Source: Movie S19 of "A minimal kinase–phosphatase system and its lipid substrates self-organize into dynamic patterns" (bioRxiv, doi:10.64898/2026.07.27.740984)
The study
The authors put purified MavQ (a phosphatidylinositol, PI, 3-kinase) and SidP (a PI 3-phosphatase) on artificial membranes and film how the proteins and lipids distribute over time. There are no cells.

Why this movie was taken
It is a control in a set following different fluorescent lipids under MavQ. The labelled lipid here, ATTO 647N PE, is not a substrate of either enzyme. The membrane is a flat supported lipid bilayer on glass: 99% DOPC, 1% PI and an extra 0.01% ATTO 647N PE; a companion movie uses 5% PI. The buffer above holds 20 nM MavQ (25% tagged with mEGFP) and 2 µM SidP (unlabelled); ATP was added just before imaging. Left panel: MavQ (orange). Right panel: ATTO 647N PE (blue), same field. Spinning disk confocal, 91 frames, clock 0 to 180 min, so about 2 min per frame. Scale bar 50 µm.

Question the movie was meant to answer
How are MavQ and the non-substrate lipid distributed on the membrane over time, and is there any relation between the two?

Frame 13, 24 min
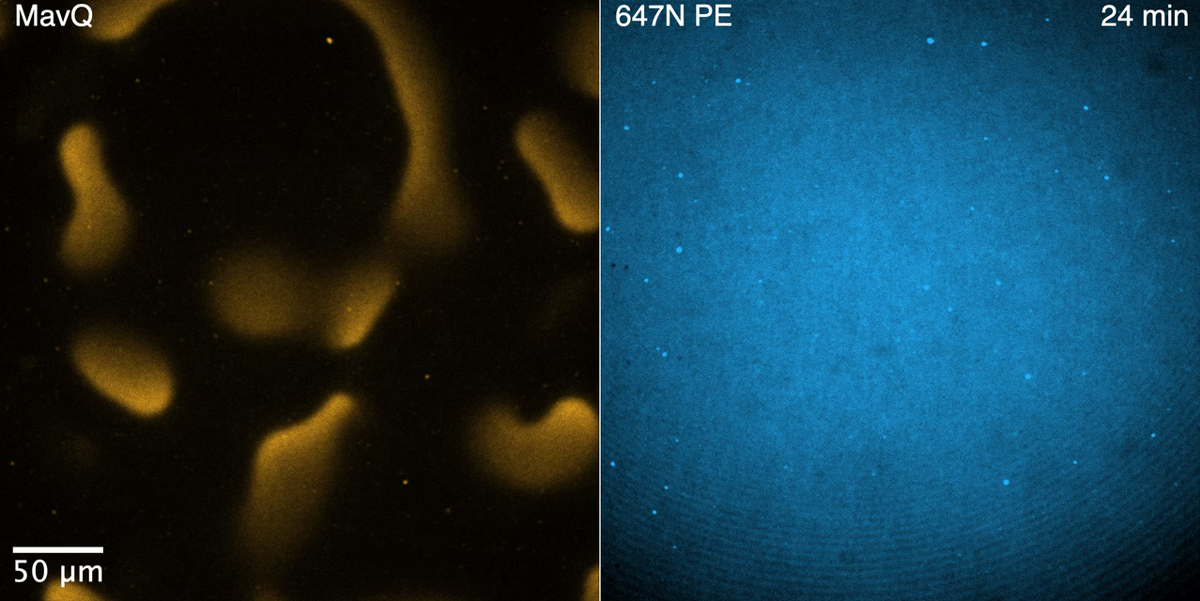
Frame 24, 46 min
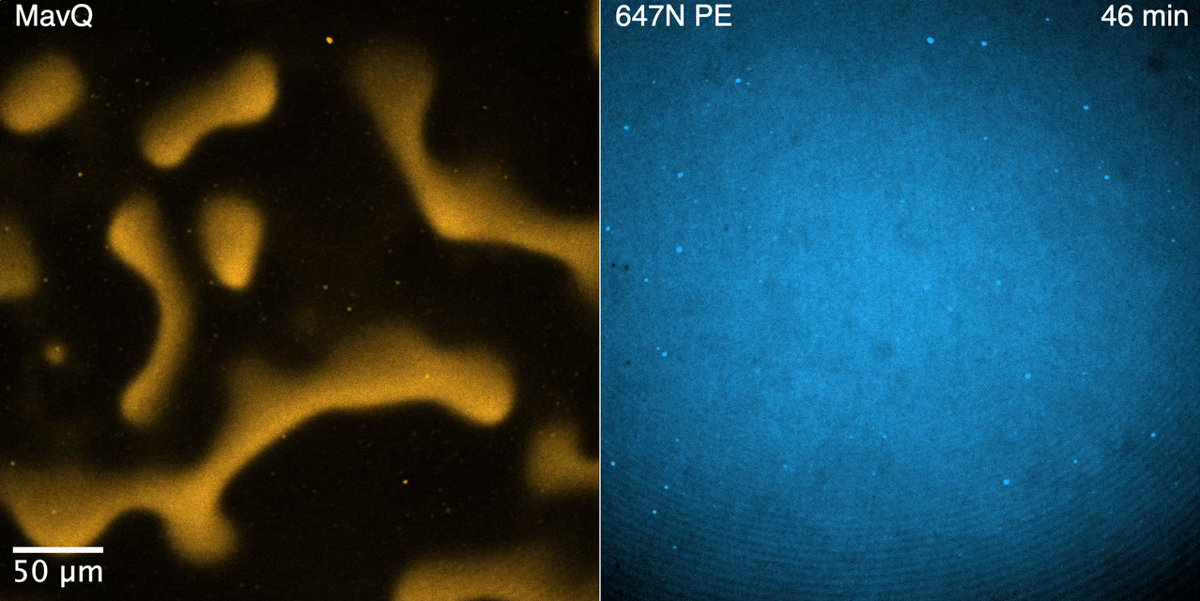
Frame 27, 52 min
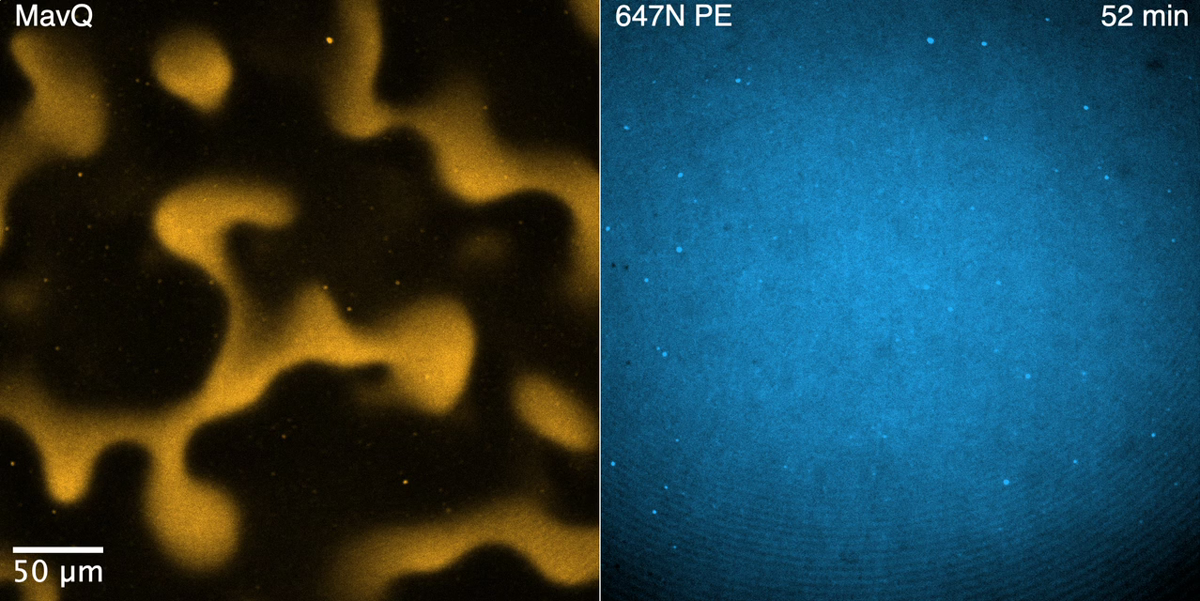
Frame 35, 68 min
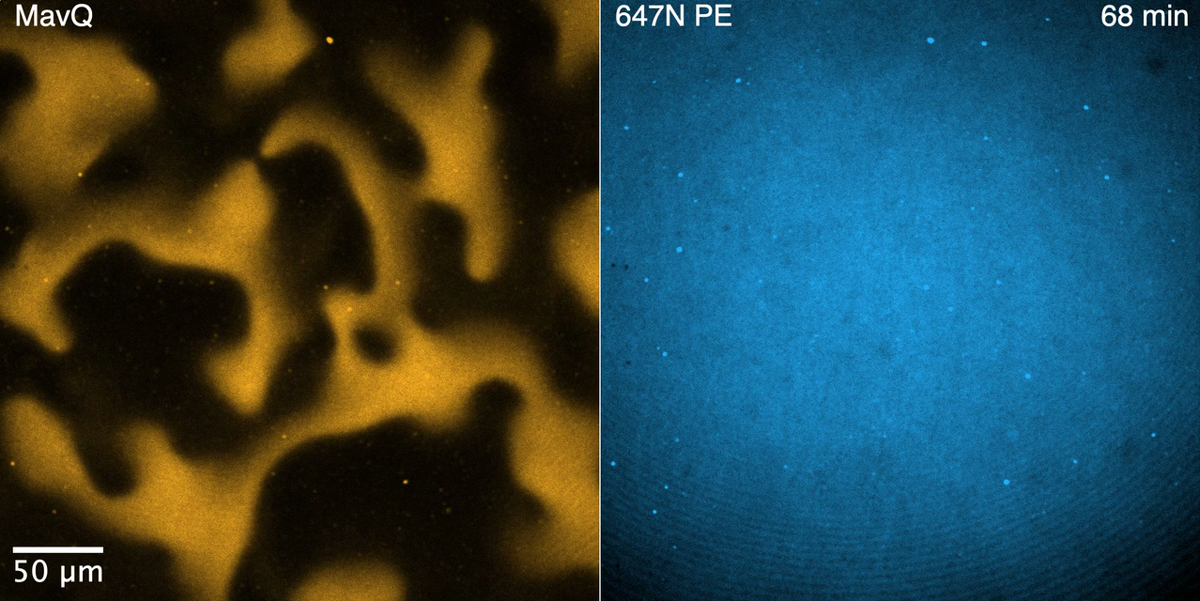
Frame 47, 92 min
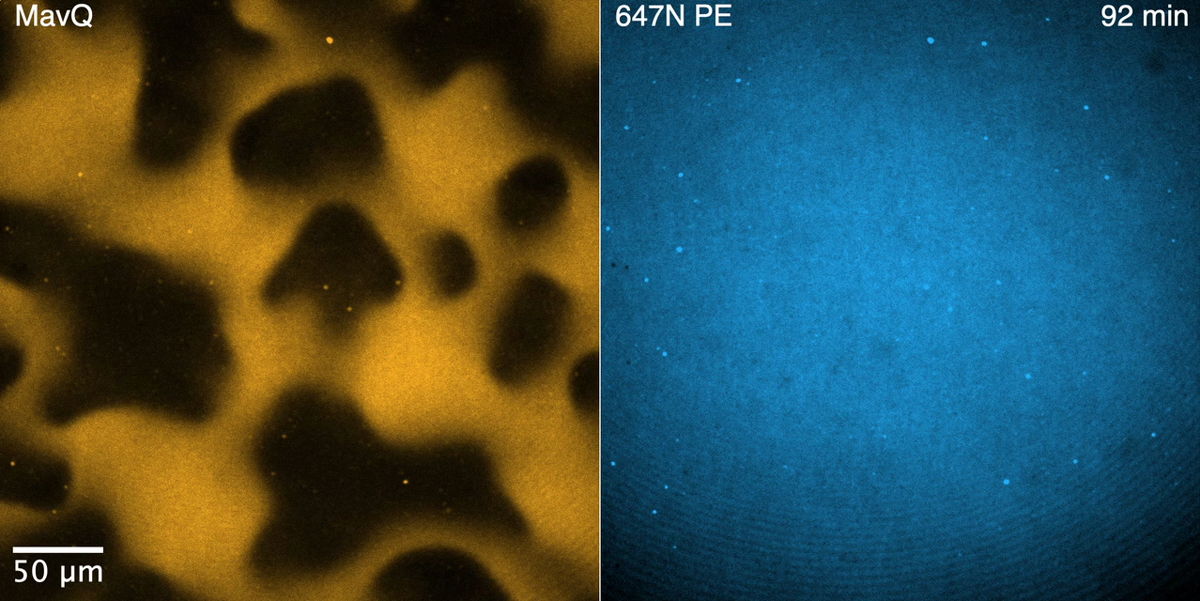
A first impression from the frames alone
A lipid neither enzyme uses carries a faint, reversible negative copy of the MavQ wave. By eye PE is even, but the notes' illumination-corrected comparison finds it about 2-4% dimmer beneath dense MavQ, following bands, merging waves and holes within one 2 min frame and recovering when MavQ leaves. PE is not a substrate, so the imprint should be physical: steric crowding, or gradients of bound protein pushing lipid along (inference). Min waves are known to displace unrelated membrane-anchored molecules. If real, every lipid map made under MavQ has a nonspecific component to subtract.

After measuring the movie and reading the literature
Patterning protein leaves faint dips in bystander lipid
Wherever the bacterial enzyme MavQ crowds onto an artificial membrane, a labelled lipid that it does not use becomes about 2-3% dimmer and brightens again when MavQ leaves; the source paper already reports this weak exclusion.

MavQ, a Legionella lipid kinase, forms moving bands that merge into a sheet on a flat membrane. The first reader suggested that a labelled PE, which neither enzyme uses, carries a faint negative copy of this pattern.

The decisive tests of cause, unlabelled MavQ and an inert bound protein, cannot be run on these movies. The observation itself can be, and it holds: PE and MavQ changed in opposite directions in 80 of 80 two-frame differences. PE falls about 2.2-2.5% per 100 MavQ display levels from frame 5 to 76, with mirrored controls near zero. It drops 1.9% where MavQ arrives and regains 2.1% where it leaves. Percentages are approximate because the video is display-scaled.

The dip repeats in 4 of 5 other movies: PE at 5% PI, PC at both PI levels and labelled PI at 5% PI. Labelled PI at 1% PI gives a strong positive copy instead, so the measurement can find either sign. The strength is not constant everywhere: it weakens with time in S15 and S12. Bleed-through of the MavQ tag would brighten the lipid channel and cannot make a dip.

Does lipid leave, or does its dye dim? If lipid leaves, it must diffuse. A diffusion model beats an instantaneous copy in 28 of 35 frames here, 35 and 27 of 35 in the two PC movies, but only 20 of 35 in S15 and 10 of 35 in S12, which counts against it. PE is slightly higher at fronts than at rears in 29 of 33 frames here and not in S12 (17 of 35), but rears are about twice as steep, so blur could contribute. Gains in fit are small (0.430 against 0.422 here), and channel timing is not given in what I read. I take displacement as likely and the lag as a lead. A steepness term adds almost nothing, yet crowding and diffusiophoresis remain unseparated.

The central claim is not new. The preprint states that PC and PE remained weakly excluded from MavQ-dense regions, cites this movie, plots it in Fig. 3H, and offers steric repulsion or diffusiophoresis. It calls the exclusion general and nonspecific, which largely makes the first reader's point about lipid maps. Figs 4, S6 and S7 do not plot a bystander lipid's timing. The nearest earlier paper opened, PMC6158289, shows MinDE waves moving unrelated membrane-anchored proteins. What is left is an approximate depth, its time course and a tentative lag.

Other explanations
1. Optical or photophysical dimming of dye beneath protein: about 15%. For: near-instantaneous, roughly linear; S12 fits best with no lag. Against: similar slopes for ATTO 647N PE and TopFluor TMR PC at 1% PI (-2.4 v -2.0% per 100 grey), and the diffusion-like lag in S18, more weakly in S19 and S14. Not excluded.
2. mEGFP bleed-through: under 2%; it would brighten, not dim (established knowledge).
3. Illumination drift, bleaching, compression: under 3%. Mirrored-MavQ nulls near zero in S19; sign flips in S16.
4. The lag alone may come from sequential exposure, from lipid following unlabelled SidP, or from interpolating between 2 min frames: about 50%. Against a fixed 20 s delay: diffusion fits better in 30, 23, 35 and 24 of 35 frames in S19, S15, S18, S14. Against a local 20 s memory: 29, 23, 35 and 25 of 35. For the rivals: a 10 s local memory is close in S19 (0.425 v 0.430), the best S15 score is diffusion shifted 20 s earlier (0.569), and in S16 a 40 s local memory beats diffusion (0.843 v 0.835).
5. Crowding against diffusiophoresis: cannot tell.

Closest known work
Nearest: the source preprint 10.64898/2026.07.27.740984 (opened by passages): same movie, same effect, same two candidate mechanisms. Left as new: only an approximate depth, its time course and a tentative lag.
Nearest earlier paper: PMC6158289 (opened by passages; Nat Commun 2018): MinDE waves move functionally unrelated membrane-attached proteins, including lipid-anchored streptavidin, read as a moving diffusion barrier. Same: nonspecific imprint of a protein wave on bystander membrane molecules. Differs: bulky anchored proteins and large-scale gradients, against single phospholipids and a dip of a few per cent; it leaves open whether waves alter local lipid content.
PMC10689845 (not opened; abstract opening): lipid-anchored proteins depleted from active Ras/PI3K membrane regions in cells.
The diffusiophoresis studies of MinDE cited by the preprint were not found in the searches.

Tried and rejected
Whole-movie median as flat field: leaves illumination gradients and made the late imprint look as if it faded; differencing with a high-pass filter gave a near-constant slope in S19. A constant slope is not general: S15 and S12 weaken with time. Fixed 20 s delay: S19 about equal to no delay (0.420 v 0.418; 17 of 35 frames). Spatial blur without memory: no better in S19 (0.421 v 0.422), slightly better in S16 (0.802 v 0.792). Steepness term for gradient-driven transport: negligible gain, coefficient of varying sign (negative in S19, S15, S18, S14, positive in S12). Whole-field PE loss as MavQ covers the field: not usable, mean PE fluctuates by several per cent.

